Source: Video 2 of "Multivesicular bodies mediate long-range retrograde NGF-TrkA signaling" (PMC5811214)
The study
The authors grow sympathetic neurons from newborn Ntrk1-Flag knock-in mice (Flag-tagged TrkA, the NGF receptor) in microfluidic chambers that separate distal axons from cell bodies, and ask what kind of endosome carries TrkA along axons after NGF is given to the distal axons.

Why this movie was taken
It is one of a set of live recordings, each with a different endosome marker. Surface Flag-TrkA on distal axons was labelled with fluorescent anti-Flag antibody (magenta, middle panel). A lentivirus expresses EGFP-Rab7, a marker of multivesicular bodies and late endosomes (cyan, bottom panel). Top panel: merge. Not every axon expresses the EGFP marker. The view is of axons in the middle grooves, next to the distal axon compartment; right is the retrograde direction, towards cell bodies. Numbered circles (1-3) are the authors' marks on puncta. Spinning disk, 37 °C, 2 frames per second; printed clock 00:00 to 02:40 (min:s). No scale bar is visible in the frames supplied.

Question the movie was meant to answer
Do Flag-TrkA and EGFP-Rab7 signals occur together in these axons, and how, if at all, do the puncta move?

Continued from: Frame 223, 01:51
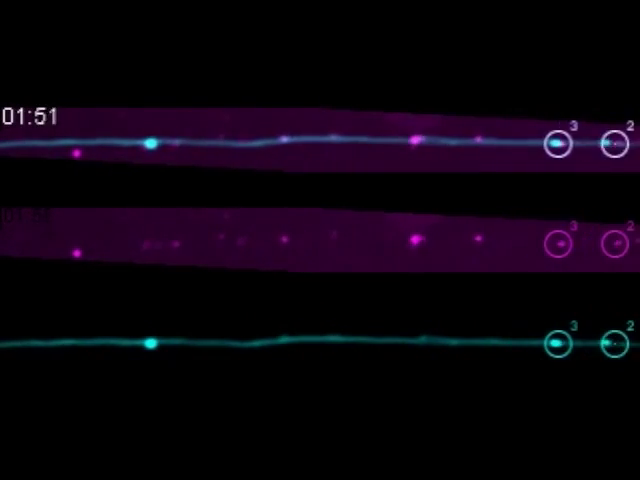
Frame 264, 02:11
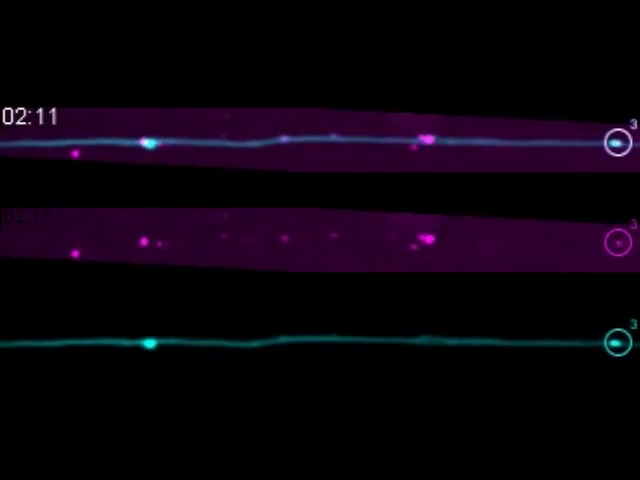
TrkA moves both ways through this groove, while the marked late endosomes still make net progress cellward. Punctum 2 leaves view by 01:54. Punctum 3 advances, slips slightly distally by 01:58, runs until about 02:04, then mostly jitters. Its TrkA leads Rab7 in the run and almost overlaps it afterwards, again fitting one carrier imaged sequentially.

The TrkA spot that passed 3 ends its pause, travels distally again and merges with the bright carrier's signal by 01:58; kinesin is the likely driver. The cluster later shows two lobes while the off-axis resident spot separates distally. Complete fusion of all three therefore looks unlikely, but which body is which is lost.

A new TrkA carrier runs cellward without distinct Rab7, decelerates and stalls by 02:08 against the Rab7-rich body. Unlike the two earlier bright carriers, which came in beside the EGFP-positive axon and crossed it, this one keeps to its midline from entry, so it is the best candidate here for a Rab7-poor TrkA carrier inside the axon. A faint TrkA spot creeps distally toward that body's other side. The body may dock or obstruct traffic, though an exactly overlying axon remains possible.

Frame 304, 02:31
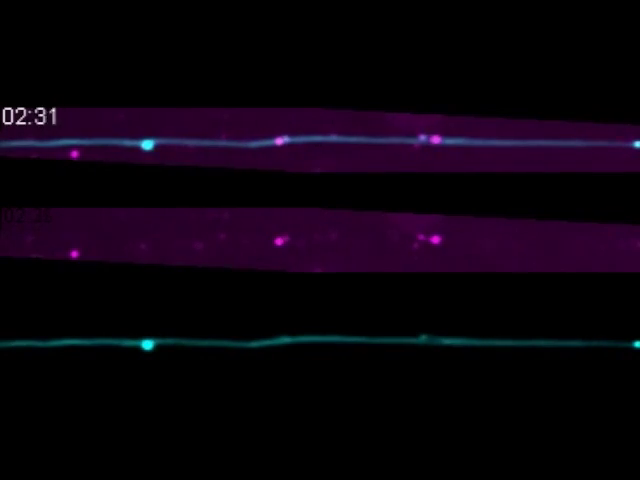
The new TrkA carrier is released from its stall at the Rab7-rich body and resumes retrograde transport. It has passed the body by 02:15, runs fastest until about 02:18, then slows and by 02:31 overlaps a resident TrkA spot at the axon's bend; docking and passing are unresolved there. It keeps to the EGFP-positive axon through the bend yet gains no distinct Rab7 while the body stays parked, so the stall was at most brief docking or obstruction, or coincidence in an overlying axon. The faint TrkA spot left where it stalled was visible before it arrived, so it was probably uncovered rather than shed. A second faint TrkA spot just cellward of the body, which had crept distally toward it, holds until about 02:24 and then appears to drift cellward by 02:31, suggesting that dynein now has the upper hand.

The brighter part of the TrkA cluster creeps cellward, separating by about 02:21 from a dimmer spot at a slight Rab7 swelling. This argues against complete fusion, although identities were already lost.

Punctum 3 reaches the edge of view by 02:15 and is largely outside by 02:21. From 02:25 a Rab7 punctum with faint TrkA lingers there: probably 3 slipping back distally, under kinesin or a tether, but another late endosome is possible.

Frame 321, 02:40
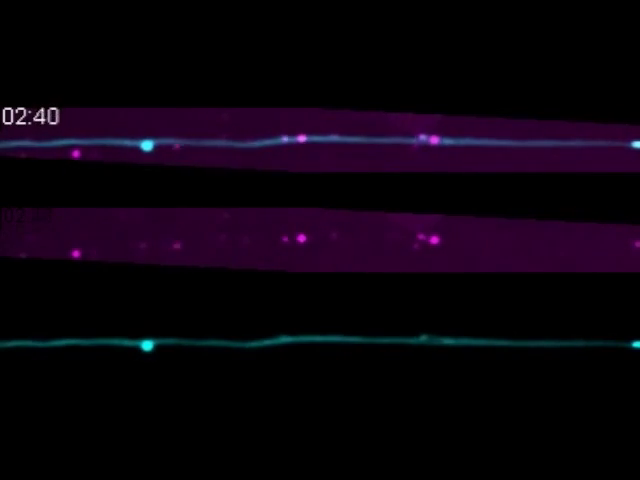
The TrkA carrier at the bend passes the resident spot rather than fusing lastingly with it. Their TrkA coincides at 02:33, then the carrier pulls cellward until about 02:37, leaving the dimmer spot at its slight Rab7 swelling. The carrier gains no distinct Rab7 and slips slightly distally by 02:40, perhaps under a tether or kinesin. The neighbouring TrkA cluster and the Rab7-rich body stay parked.

At the cellward edge, more of the lingering Rab7 punctum comes into view, with TrkA. This fits 3 slipping back, though its identity remains uncertain. Beside the axon, faint TrkA emerges cellward of the long-stalled punctum. The spot beyond the Rab7-rich body, clearer by 02:40, is probably the faint body already there, which has slipped back distally, rather than a fast new arrival.

Across the movie, all three marked puncta carried TrkA with Rab7 and made net retrograde progress with pauses and reversals, supporting late endosomes as TrkA carriers. The TrkA lead grew with speed in all three, equivalent to about half a second of travel, as sequential exposures of single carriers would give. Two bright Rab7-poor carriers crossed this axon and probably ran in a neighbour; the last one kept to its midline and may be another class. Receptor signalling was not measured.

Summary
Sympathetic axons bring target-derived NGF signals home by internalising TrkA and moving it along microtubules, a retrograde run known to depend on dynein. In this movie one axon expresses EGFP-Rab7, and three marked puncta carry Rab7 with Flag-TrkA. Each moves on its own schedule. Punctum 1 runs, pauses at about 00:22–00:25 and leaves cellward by 00:26. Punctum 2 jitters until about 00:14, then advances with long pauses (about 01:04–01:23 and 01:34–01:38) and leaves by 01:54. Punctum 3 stalls repeatedly, slips distally around 01:16 and 01:58, and reaches the cellward edge by 02:15. Such switching probably reflects local competition among dynein, kinesin and tethers. A smaller dual-labelled body runs into 3 near 00:04; probably the same one leaves it by 00:26 and overtakes 2 by 00:48. A Rab7-rich body with little distinct TrkA stays parked throughout. Brighter TrkA carriers without distinct Rab7 also move cellward, overlapping marked puncta or resident spots and usually separating again. A few TrkA puncta move distally, so traffic is mainly, not exclusively, retrograde.

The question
Yes: TrkA and Rab7 occur together in all three marked puncta and make net retrograde progress together, with pauses and brief reversals. Comparing 00:00, 00:21, 00:54 and 01:28 shows this best. TrkA leads during runs, nearly superimposes on Rab7 during pauses and tends to fall slightly distal to it during reversals. The gap grows with speed in all three puncta, equivalent to about half a second of travel, as sequential exposures of one carrier would produce; a small internal offset is not excluded.

The answer is clear for shared transport, but partial for what carries TrkA generally. Several TrkA puncta lack distinct Rab7, and some of these lie in unlabelled axons. Three chosen puncta in one axon give no frequency. Rab7 cannot separate multivesicular bodies from other late endosomes, and signalling was not measured.

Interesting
1. A Rab7-poor TrkA carrier keeps to the EGFP-positive axon's midline from its entry near 01:54 to 02:40, pausing at the parked Rab7-rich body. The two earlier bright carriers instead crossed from one side of this axon to the other (00:15–00:30 and 01:03–01:17), so their meetings with puncta 2 and 3 were probably optical overlap with a neighbouring axon. The last carrier could be another endosome class: in similar cultures axonal TrkA was found in both Rab11 and Rab7 endosomes [PMC5856830]. Moderate confidence in its path, low in its class. Test with a membrane fill in sparsely labelled axons, plus Rab5 or Rab11 markers.

2. The parked Rab7-rich body is elongated along the axon at 00:21 but rounder by 01:28 and 02:40, while its total Rab7 signal stays about constant. At 00:00 punctum 3 overlaps it, so its shape cannot be judged then. It could be compacting or maturing, but nothing shows it gathering Rab7, although its centre is close to saturation. Moderate confidence in the shape change, low in its cause, since focus could contribute. Test with z-stacks, LysoTracker, LAMP1 and correlative electron microscopy.

3. Dim TrkA spots persist at slight Rab7 swellings, and carriers in this axon pause or slow at some of them (punctum 2 at 00:30–00:33, punctum 3 at 01:09–01:16, the last TrkA carrier near 02:31). They reappear unmoved afterwards. They could mark docking or crowding sites. High confidence in the persistence, low in the function. Test by mapping pauses against microtubule ends and mitochondria, and by photoactivating TrkA to detect exchange.

